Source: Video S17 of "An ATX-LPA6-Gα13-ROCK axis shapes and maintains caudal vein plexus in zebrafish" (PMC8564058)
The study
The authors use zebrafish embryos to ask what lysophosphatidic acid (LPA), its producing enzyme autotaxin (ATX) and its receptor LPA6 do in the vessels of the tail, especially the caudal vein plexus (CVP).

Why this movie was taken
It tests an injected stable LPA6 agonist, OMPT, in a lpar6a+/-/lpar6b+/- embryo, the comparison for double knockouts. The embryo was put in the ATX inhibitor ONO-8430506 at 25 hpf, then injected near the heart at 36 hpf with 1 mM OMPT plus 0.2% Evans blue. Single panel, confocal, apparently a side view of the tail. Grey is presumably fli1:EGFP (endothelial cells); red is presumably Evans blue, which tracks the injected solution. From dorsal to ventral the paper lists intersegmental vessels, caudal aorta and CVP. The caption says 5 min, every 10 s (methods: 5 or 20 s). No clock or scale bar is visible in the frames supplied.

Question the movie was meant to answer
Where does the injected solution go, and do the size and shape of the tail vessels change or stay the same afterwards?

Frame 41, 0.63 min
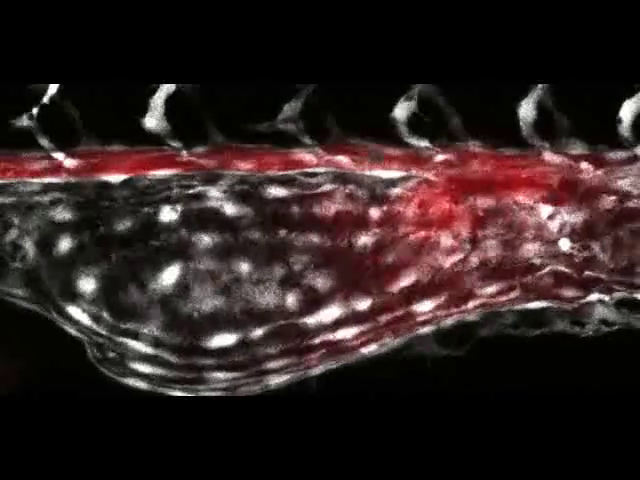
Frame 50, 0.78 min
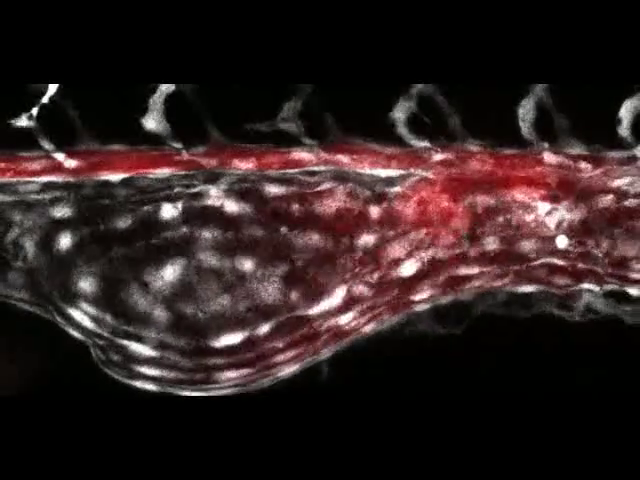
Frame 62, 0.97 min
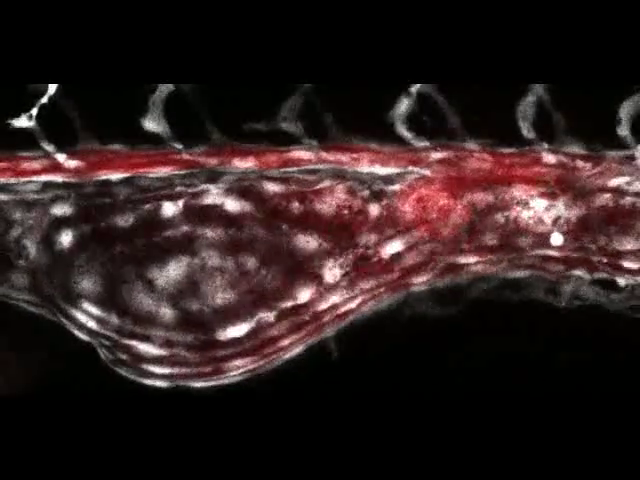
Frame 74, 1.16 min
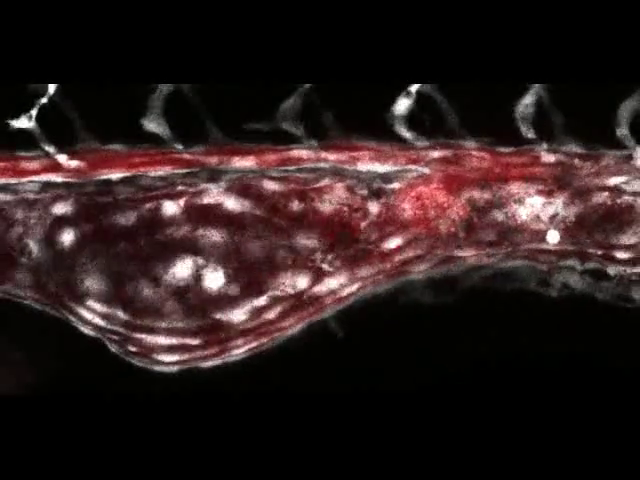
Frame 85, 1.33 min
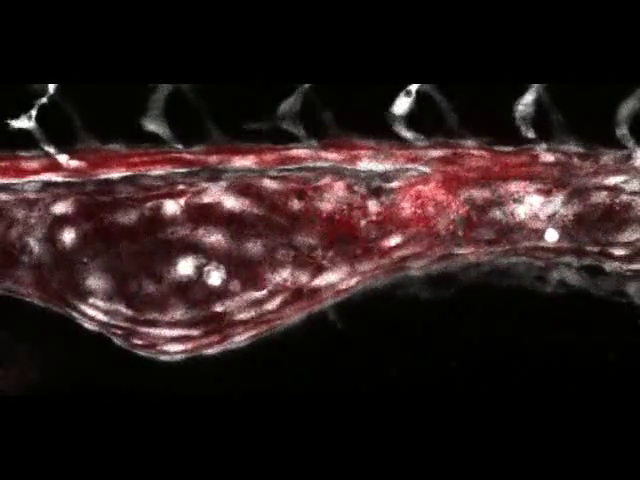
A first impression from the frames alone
The ATX-inhibited plexus collapses within minutes, as a front following the agonist-bearing solution. Frames: Evans blue goes from aorta to caudal CVP to rostral bulge. Narrowing follows the same order: aortic lumen first, caudal ventral wall from about 0.4 min, bulge from about 0.9 min. The bulge ends at roughly half its first visible depth and never reopens. Known: LPA receptors can act through G12/13 and Rho, fast enough for this. Inference: endothelium formed with ATX inhibited still has its contractile machinery and lacked mainly the signal, so the enlarged sac is rapidly reversible in calibre and not a fixed malformation. Net emptying is a rival cause.

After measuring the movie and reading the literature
LPA-like drug shrinks swollen fish vein within minutes
When a stable LPA-like drug reaches the swollen tail vein of a zebrafish embryo, the vein narrows to about half its depth within roughly two to three minutes, starting at the tail-tip end where the drug enters first, which is essentially the result the source paper already reports.

What is missing comes first. No heart or flow recording after OMPT was found, so local contraction cannot be separated from partial emptying behind a narrowed aorta. Endothelial autonomy is also untested.

What is seen is clear. The tail vein, formed with autotaxin inhibited, begins as one swollen sac. OMPT with Evans blue comes down the aorta, enters the caudal plexus and moves rostrally. Measured from the aorta floor, depth falls to 52-56% at three positions and does not recover. The aorta narrows before the bulge moves. The ventral wall moves first caudally and last rostrally; this order survives removal of five columns clipped by the field edge. One image every 5 s, not the captioned 10 s, best matches Fig 6C.

The collapse repeats: 3 of 3 ATX-inhibited OMPT embryos with uninhibited ROCK, counting this one. The single OMPT embryo with a normal plexus narrows less, and no order can be resolved. The single vehicle embryo fills with dye and keeps its calibre. The single Rockout embryo narrows slightly, in the same caudal-first order, so inhibition is partial. The double-knockout movie was not opened; Fig 6D and F show calibre largely kept in four embryos, while one of four double heterozygotes barely constricted.

The best explanation is LPA6- and ROCK-dependent contraction. The sac therefore responds and its calibre can recover quickly; that it lacked mainly the signal is an inference. The movie does not show a subdivided plexus returning.

The 'front following the agonist' needs narrowing. Order broadly matches dye in all three collapsing embryos, but the lag is about 22-40 s caudally and at mid-sac and 5-22 s rostrally, and in mmc17 the most rostral wall moves at or slightly before dye detection, within one 20-s sample. A mechanical or drainage effect spreading from the caudal end could give the same order.

The core result is not new. The source paper states that OMPT shrinks the plexus as soon as it arrives, that the aorta constricts, that LPA6 and ROCK are needed, and that endothelial contractile force is the proposed cause. Its Fig 6 and S11 show it. Rho-kinase-dependent LPA pressor responses were known in mice. Only the position-resolved timing is unreported, a small refinement.

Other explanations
1. Passive emptying through a weak heart or narrowed aorta. For: aorta narrows first; collapsing sacs hold dimmer dye; collapse follows flow order; rostral wall sometimes moves at or before dye detection. Against: no collapse in vehicle; ROCK and LPA6 dependence, though those could act on heart or aorta. About 12% as main cause, likely a contributor. The decisive test (heart or flow recording, or stopping the heart) was not found in the paper and cannot be run here.
2. Injection volume, dye or mounting time. Against: vehicle keeps calibre (Fig 6A/E). About 1%.
3. Drift, focus or field clipping. For: tail rises and tilts; 5 columns clipped. Against: depth from the aorta floor halves at unclipped columns; order survives without clipped columns; Fig 6C cross-sections shrink. About 1%.
4. ORDER set by displaced fluid or mechanical pull from the caudal squeeze, not by local drug arrival. For: rostral swelling first, and shrinking lag rostrally. Against: nothing decisive; slight vehicle swelling (344 to 351 px) weakens the swelling point. About 35% as the main reason for the order.

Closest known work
PMC8564058 (source; opened): the same embryos, drug, collapse, aortic constriction, controls and mechanism. Left as new: only position-resolved timing of wall against dye, whose order is already visible in Fig 6B, C and G.
PMC6389983 (passages opened): i.v. LPA in mice raises blood pressure for about a minute, Rho-kinase-dependent, mainly via LPA4, also weaker in LPA6-deficient mice; same pathway, but adult mouse, blood-pressure readout, transient.
PMC11241118 (passages opened): LPA constricts mouse aortic rings through LPAR1 and COX/thromboxane; different receptor, tissue and mechanism.
PMC8318303 and PMC5378338 (abstracts only): flow and actin in caudal vein pruning/regression; slower, no acute agonist.

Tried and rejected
Raw ventral edge as calibre: rejected for depth because the tail rises; kept only for timing and comparison of travel. Aorta red half-width where dye fills the CVP: values discarded (widths about 64-94 px in mmc20, parts of mmc16, last frames of mmc17). Caption interval of 10 s: would make this movie about 9 min and misalign it with Fig 6C. Column-wise p values: discarded, columns are not independent. A front in mmc15: not resolved; every column moved by the same image. A check stopped with an error at mmc15 after the main, mmc17 and mmc20 results; a check supplied edge timing for the remaining movies, without dye lag.

